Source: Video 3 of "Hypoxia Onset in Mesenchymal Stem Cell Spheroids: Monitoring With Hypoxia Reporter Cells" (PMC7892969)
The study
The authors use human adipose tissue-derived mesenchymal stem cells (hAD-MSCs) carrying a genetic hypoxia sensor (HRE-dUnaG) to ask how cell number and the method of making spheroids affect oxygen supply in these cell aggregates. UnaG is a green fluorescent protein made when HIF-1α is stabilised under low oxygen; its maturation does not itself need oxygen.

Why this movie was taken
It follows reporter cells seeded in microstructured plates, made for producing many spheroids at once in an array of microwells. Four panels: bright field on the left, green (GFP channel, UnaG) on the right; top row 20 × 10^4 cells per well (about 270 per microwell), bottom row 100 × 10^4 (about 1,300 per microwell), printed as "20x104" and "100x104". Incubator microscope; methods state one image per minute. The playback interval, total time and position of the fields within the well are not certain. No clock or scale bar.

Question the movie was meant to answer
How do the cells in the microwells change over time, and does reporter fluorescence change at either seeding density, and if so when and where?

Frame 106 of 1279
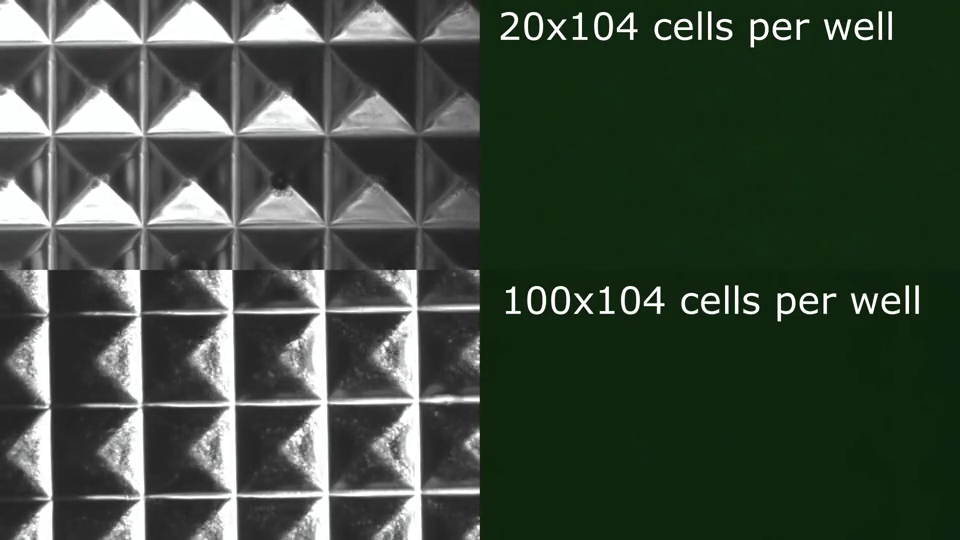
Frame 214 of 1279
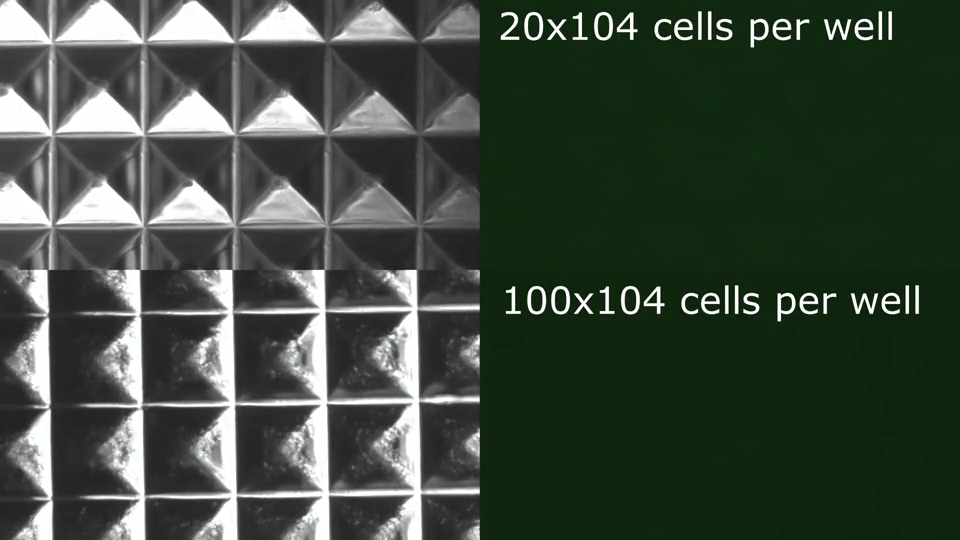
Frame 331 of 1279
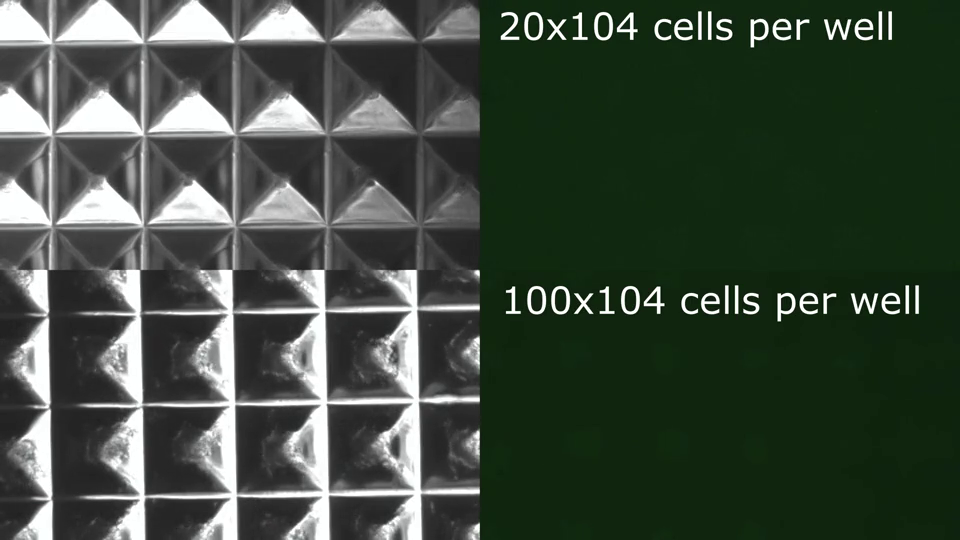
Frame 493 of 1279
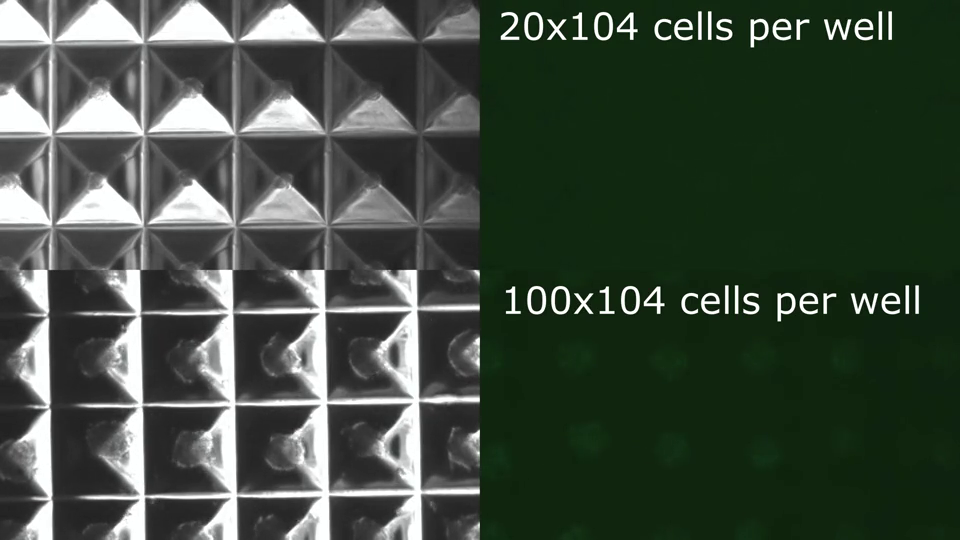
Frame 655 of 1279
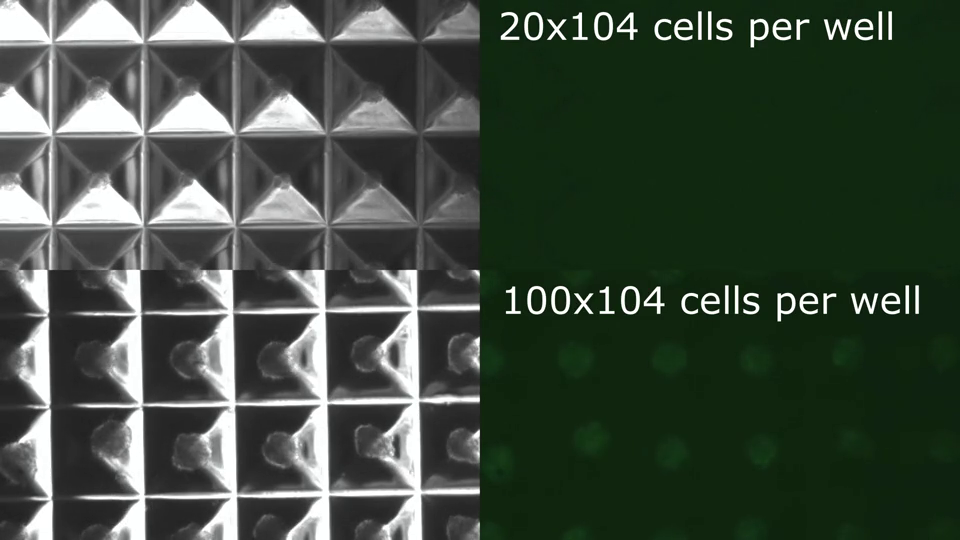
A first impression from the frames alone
UnaG starts before compaction and in step across pits that differ in shape. Faint UnaG appears from about frame 250 over broad, uncompacted masses and rises together in neighbouring pits, although their layers withdraw at clearly different times. Reporter synthesis takes time, so the oxygen drop must be earlier still. If each aggregate made its own hypoxia by becoming dense, onset should follow local compaction. The common timing favours oxygen draw-down in the medium shared by the whole well. The two densities differ fivefold per pit and per well, so the movie alone cannot separate these.

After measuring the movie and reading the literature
Hypoxia signal rises before cell clumps round up
In one crowded well, a low-oxygen signal became visible in all 8 fully visible pits within about 60 frames of each other and before their clumps were round, but the movie cannot tell whether the shared liquid ran low on oxygen or each pit starved itself on the same clock.

Two tests that the claim needs are missing. No pit was filled differently from its neighbours and no oxygen was recorded over time, so shared and local oxygen loss cannot be separated. And my pit-by-pit comparison of UnaG with compaction failed: two halves of the same pit gave unrelated compaction times.

What is seen comes from one dense well. Green signal summed over fixed boxes, so that contraction alone cannot raise it, climbs in 11 of 11 measured pits. In the 8 fully visible pits it crosses a fixed level at frames 244-304 and 20% of plateau at 322-364. Ten of 11 pits lie within 42 frames of the mean curve, and an injected 60-frame delay was recovered. At frames 301-361 none of 8 clumps is round by eye; rounding follows from about 450 to beyond 600. The one sparse well shows no rise.

Several measurements cut against the first reading. Withdrawal from the walls overlaps onset, so the order is 'before rounding', not 'before compaction'. The first detectable signal is a central patch in 8 of 11 pits, not a broad mass, though a dim skirt could be hidden. Spread widens to 111 frames at 50% of plateau, and line-fit onsets range from 150 to 266. B4, which rounds later than B3, is earlier at 10-35% of plateau but later at fixed levels and at 50%. Frame 250 reflects detection: 3-4 grey levels, with a keyframe at 253. In Videos 1 and 2 aggregates form before they glow.

Synchrony does not show shared medium. Pits seeded together with similar numbers would also starve themselves together. Outside evidence favours the medium as the larger term: with published consumption and an assumed well area, 10^6 cells would lower oxygen by about 77-256 uM through still medium, against a few uM within a 180-um spheroid (inference). The paper measured lowered oxygen in this medium, but unevenly, 14.6% to 8.4%, so a uniform common oxygen level is wrong. I put shared draw-down at about 50%, local depletion on a common clock at 30%.

The nearest known work that I opened is the source itself, which reports density and position but not timing, and a study of oxygen limitation by medium depth. What is left as new is only the order in time, in one well. Filling a few pits, or changing medium depth at fixed cell number, would decide the cause.

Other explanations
1. Local self-hypoxia on a common seeding clock (about 30%). For: equal cell number and start time predict synchrony before rounding; first detectable green is central in 8 of 11 pits. Against: estimated local drops are small beside the medium drop, an inference only. Not excluded by the movie.
2. Compaction-driven onset in each pit (about 12%). For: onset overlaps wall withdrawal in the 8 pits; B4, the late rounder, is later by absolute level and at 50%; masses form first in Videos 1 and 2; one pit-wise correlation reached +0.66. Against: B4 is earlier at 10-35% of plateau; 0 of 8 pits is round at onset; in Video 1 the 1x10^4 cells gather into a dark mass with no lasting green, so compaction alone is not enough there. The decisive test failed for lack of a reliable measure.
3. Apparent synchrony from compression, display floor or normalising (about 8%). For: keyframe at 253 and 3-4 grey levels at onset. Against: 2000-level crossings also lie within 295-364, away from keyframes.
4. Autofluorescence or gathering cells: the sum rises from about zero after cells are already in the pits, and the sparse well shows no rise; unlikely, not separately tested with non-reporter cells.

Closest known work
NEAREST: PMC7892969 (source, opened): same well type and reporter, density effect, lowered and uneven medium oxygen at 24 h. Left as new: only the time order, visible UnaG in step across 8 fully visible pits before rounding.
PMC11148168 (opened at passages): standard medium depth makes cultured adipocytes hypoxic because consumption exceeds diffusion, with HIF1alpha response; same mechanism, no microwell timing.
PMC2918620 (opened at passages): MSC oxygen use; used for the estimate.
PMC11067257 (opened at passages): HRE-eGFP-ODD over time in tumour spheroids; drug effects, not formation.
PMC9818744 (opened at passages): adipose MSC spheroids respire more than monolayers; no reporter timing.
PMC11321643 (abstract only): cell consumption sets pericellular oxygen. PMC6023212 (abstract only): microwell aggregation imaging, no oxygen reporter in abstract.
The search was limited (10 queries), so absence in print is not shown.

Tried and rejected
Pit-wise compaction correlations: mixed signs and split-half reliability near zero; not used. Extrapolated onset by line fit: 150-266, a wide spread that is unstable on the right side and speaks against precise synchrony of true onset. B3/B4 as a clean case: rejected, since the order depends on the threshold. Broad signal at onset: not seen, but a dim skirt cannot be excluded. Simple vignetting for the left-right fall: late sparse background is centre-peaked, which does not match, but focus and drift remain. First diffusion run had a unit error and was replaced.

